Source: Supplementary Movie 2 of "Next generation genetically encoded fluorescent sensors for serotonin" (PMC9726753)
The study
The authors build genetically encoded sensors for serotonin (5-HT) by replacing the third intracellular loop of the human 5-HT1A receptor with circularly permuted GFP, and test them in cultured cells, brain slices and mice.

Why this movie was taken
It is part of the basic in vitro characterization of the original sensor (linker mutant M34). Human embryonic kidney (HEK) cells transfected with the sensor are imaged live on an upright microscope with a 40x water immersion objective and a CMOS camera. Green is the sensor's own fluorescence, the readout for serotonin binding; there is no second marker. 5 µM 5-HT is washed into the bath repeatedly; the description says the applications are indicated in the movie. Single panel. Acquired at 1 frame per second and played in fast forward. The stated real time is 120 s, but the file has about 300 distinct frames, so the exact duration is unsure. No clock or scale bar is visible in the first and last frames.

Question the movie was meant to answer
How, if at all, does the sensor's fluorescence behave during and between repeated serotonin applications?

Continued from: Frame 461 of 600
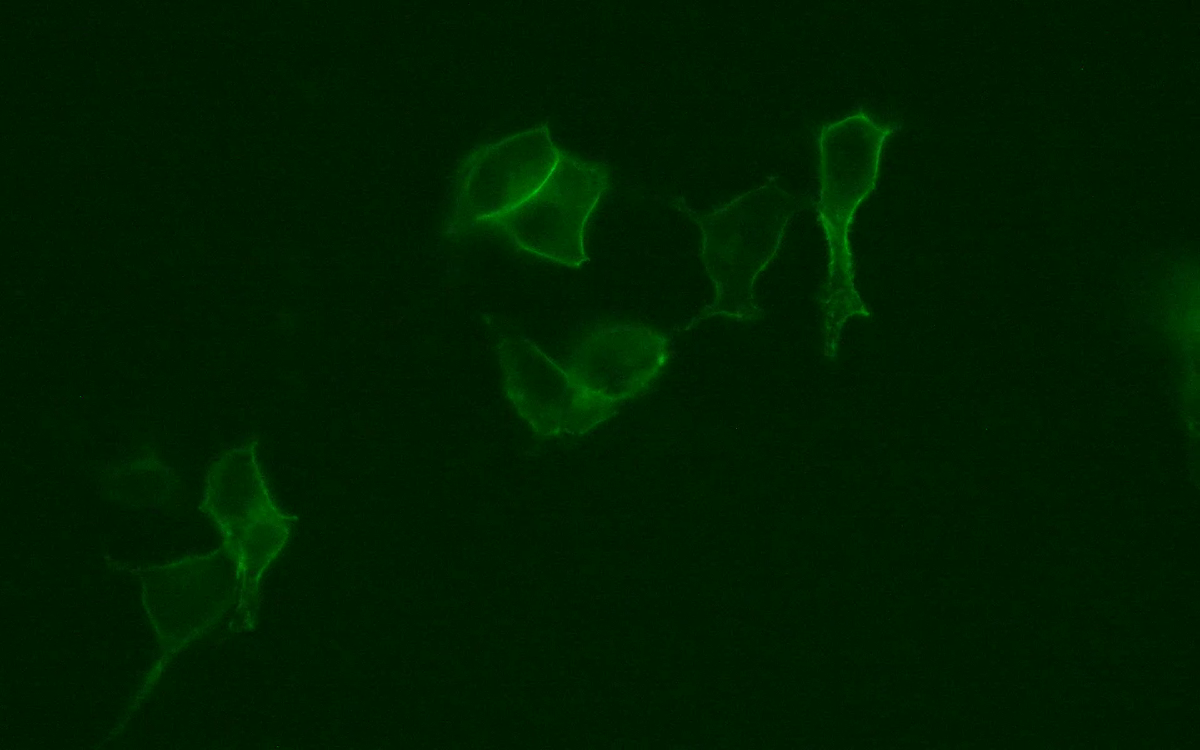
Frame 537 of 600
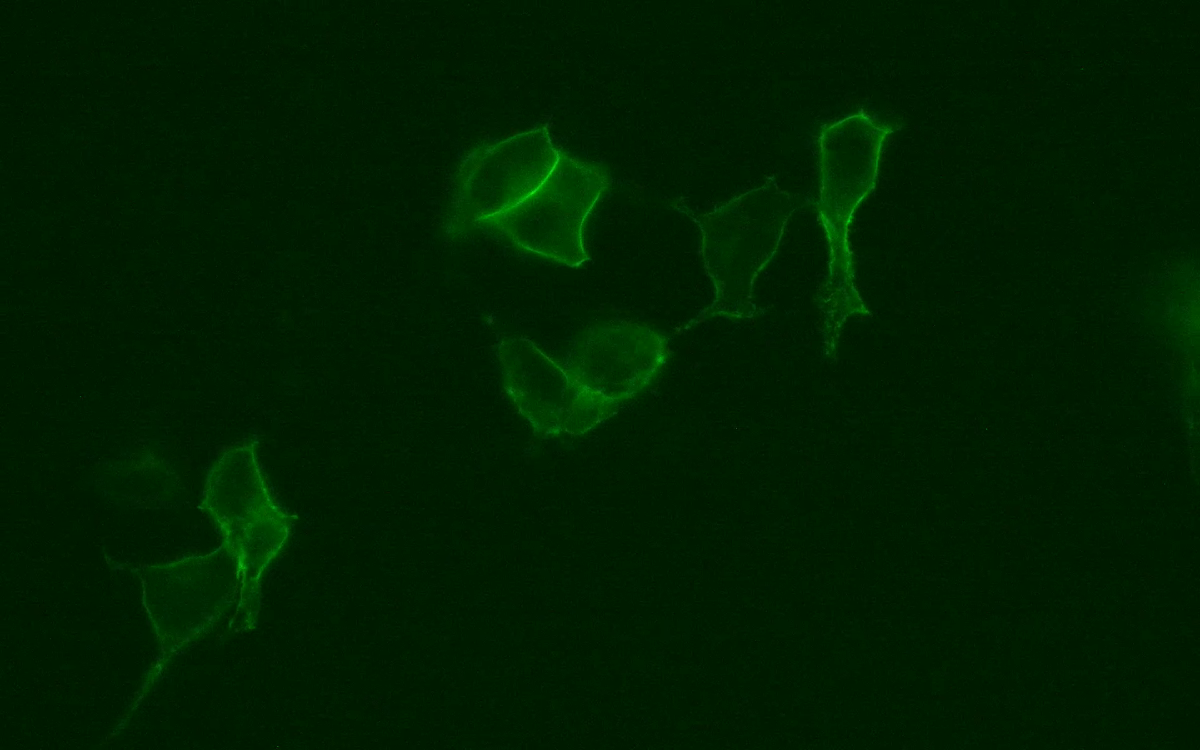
The sensor has nearly finished its fourth recovery and rests on a bright plateau, probably mostly unbound. Over roughly 15 to 76 s, the upper pair's edges and junction gain about a quarter to a third, the lower pair and the far cluster gain less or similarly, and the tailed cell, recovered earlier, gains about an eighth before levelling off. The junction's late gain repeats the earlier lag and fits slow loss of ligand where two receptor-rich membranes meet, though focus may contribute.

No fifth 5-HT mark appears, although the earlier rhythm would have brought one at about frame 510, with dimming near frame 529. The membranes stay bright through that time, a useful control: when serotonin is withheld, the sensor does not darken. This ties the four dimmings to ligand more firmly than to periodic focus drift, although a solution-exchange effect would need a serotonin-free wash to exclude.

Even with this longer rest, outlines return to only about 73 to 82% of their level before any serotonin, and light summed over whole cells is down by about 14 to 26%, so blur alone is a poor explanation. A modest part of the responsive surface sensor, or of its brightness, has probably been lost.

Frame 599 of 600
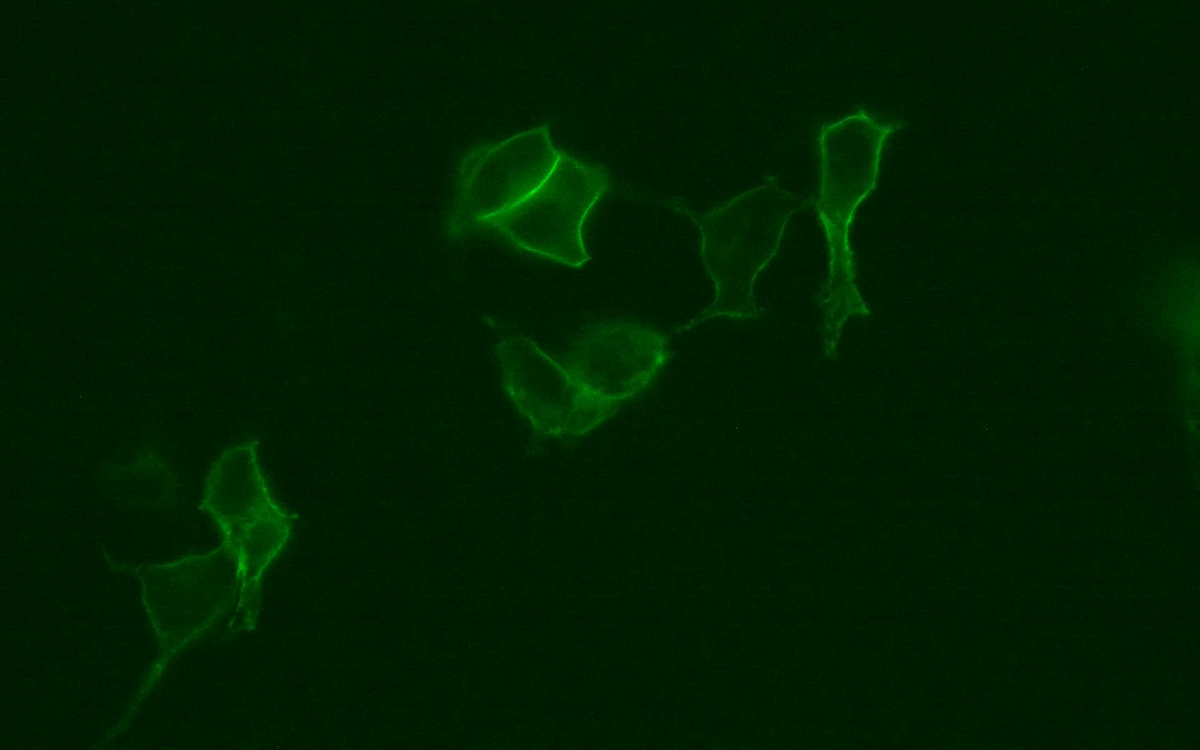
The sensor stays in its bright, probably mostly unbound state, with no fifth 5-HT mark and no dimming. Over roughly 12 to 62 s, the lower pair, the tailed cell and its weak neighbour hold steady within a few percent, while the far cluster and the upper pair with its junction creep up by 1 to 3%. Most of the serotonin that will leave these receptors has therefore probably done so, and the missing fifth to quarter of the starting signal is unlikely to be ligand still coming off.

This rest under illumination shows little bleaching or further loss, and the stretch before the first application was equally flat. The shortfall therefore built up during the exposures and recoveries, as modest internalization or a lasting change in some receptors would produce, though slow focus drift and cell movement contribute in some cells.

Across the movie, the receptor-cpGFP fusion dims within seconds at each of four exposures and brightens again more slowly after each one, with a response that shrinks modestly from first to last. A serotonin-free wash would still be needed to exclude solution-exchange effects.

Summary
These HEK cells display a 5-HT1A receptor carrying cpGFP in place of its third intracellular loop, mostly at the plasma membrane. The sensor is bright at rest and dims when serotonin binds, probably because helix movement leaves the chromophore less fluorescent. The 5-HT mark is on for about 30 frames in every 120. The stated 120 s gives 0.2 s per frame, but the frames appear to be distinct, so the stated 1 frame per second would give 1 s; times are ranges.

Dimming began near frames 49, 168, 288 and 409 (about 10–49, 34–168, 58–288 and 82–409 s), each time 17 to 19 frames after the mark appeared, probably reflecting delivery. Exposed membranes fell in about 5 frames, the slowest junction in about 10. Recovery was far slower, with time constants of very roughly 25 to 60 frames, as expected if washout and unbinding limit it. Hazy interiors lost about a quarter to two fifths when outlines lost about half to two thirds, so surface receptors were probably the main responders. With no fifth mark, the membranes stayed bright to the end.

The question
The sensor darkens during each serotonin application and brightens again between them, four times. The movie answers this clearly for direction, reversibility and repeatability. Frames 49 to 63, 167 to 171, 287 to 291 and 409 to 417 show the dimming; frames 91, 229, 363 and 461 show recovery, and 537 to 599 show stability without further serotonin.

The responses are not quite equal. Exposed outlines lost about 57 to 67% at first and mostly about 46 to 53% by the fourth round, because the bright level fell to about 72 to 82% of its start while the lows stayed level or rose slightly. Part of the early shortfall is recovery cut off by the next application, but the final rest did not restore it. The steady stretches before the first and after the last exposure argue against simple bleaching, and light summed over whole cells falls too, so focus alone is unlikely. Modest internalization or lasting receptor change is possible; no internal spots appear, and this movie cannot decide. Without a serotonin-free wash or antagonist, specificity is not proven, and uncertain timing and delivery prevent true rate estimates.

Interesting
First, the junction between the two bright cells dims late and slowly and recovers late in every round (frames 229, 411, 461). After the first round it is below the display limit, so saturation does not explain this. In Supplementary Movie 1, with one application, two cell junctions also start to dim later than free edges, though they are bright enough there for the display to matter. Dense receptors facing each other may capture and rebind ligand. I am fairly confident in the lag, less in its cause. Confocal traces of junctions and free edges at different expression levels would test it.

Second, the cells respond in a fixed order: the lower pair's free edges, the weak cell and the far cluster first, then the tailed cell a frame or so later, and the upper pair last. The tailed cell nevertheless recovers first. Expression does not set the order, because the lower pair's well-labelled free edges lead. Local flow or shelter is the likelier cause, with moderate confidence; reversing the flow would test it.

Third, by frame 599 the tail is smoother than the speckled tail of frame 1, and the upper pair's outer corner has drawn in. Speckle contrast drops at each dimming and returns, so much of it reports surface sensor, but it ends about a quarter lower than it began. This may be ordinary membrane remodelling, possibly influenced by serotonin signalling if the sensor still couples to G proteins, which is a guess. Focus may explain part of the change. Z-stacks, vehicle washes and pertussis toxin would test it.

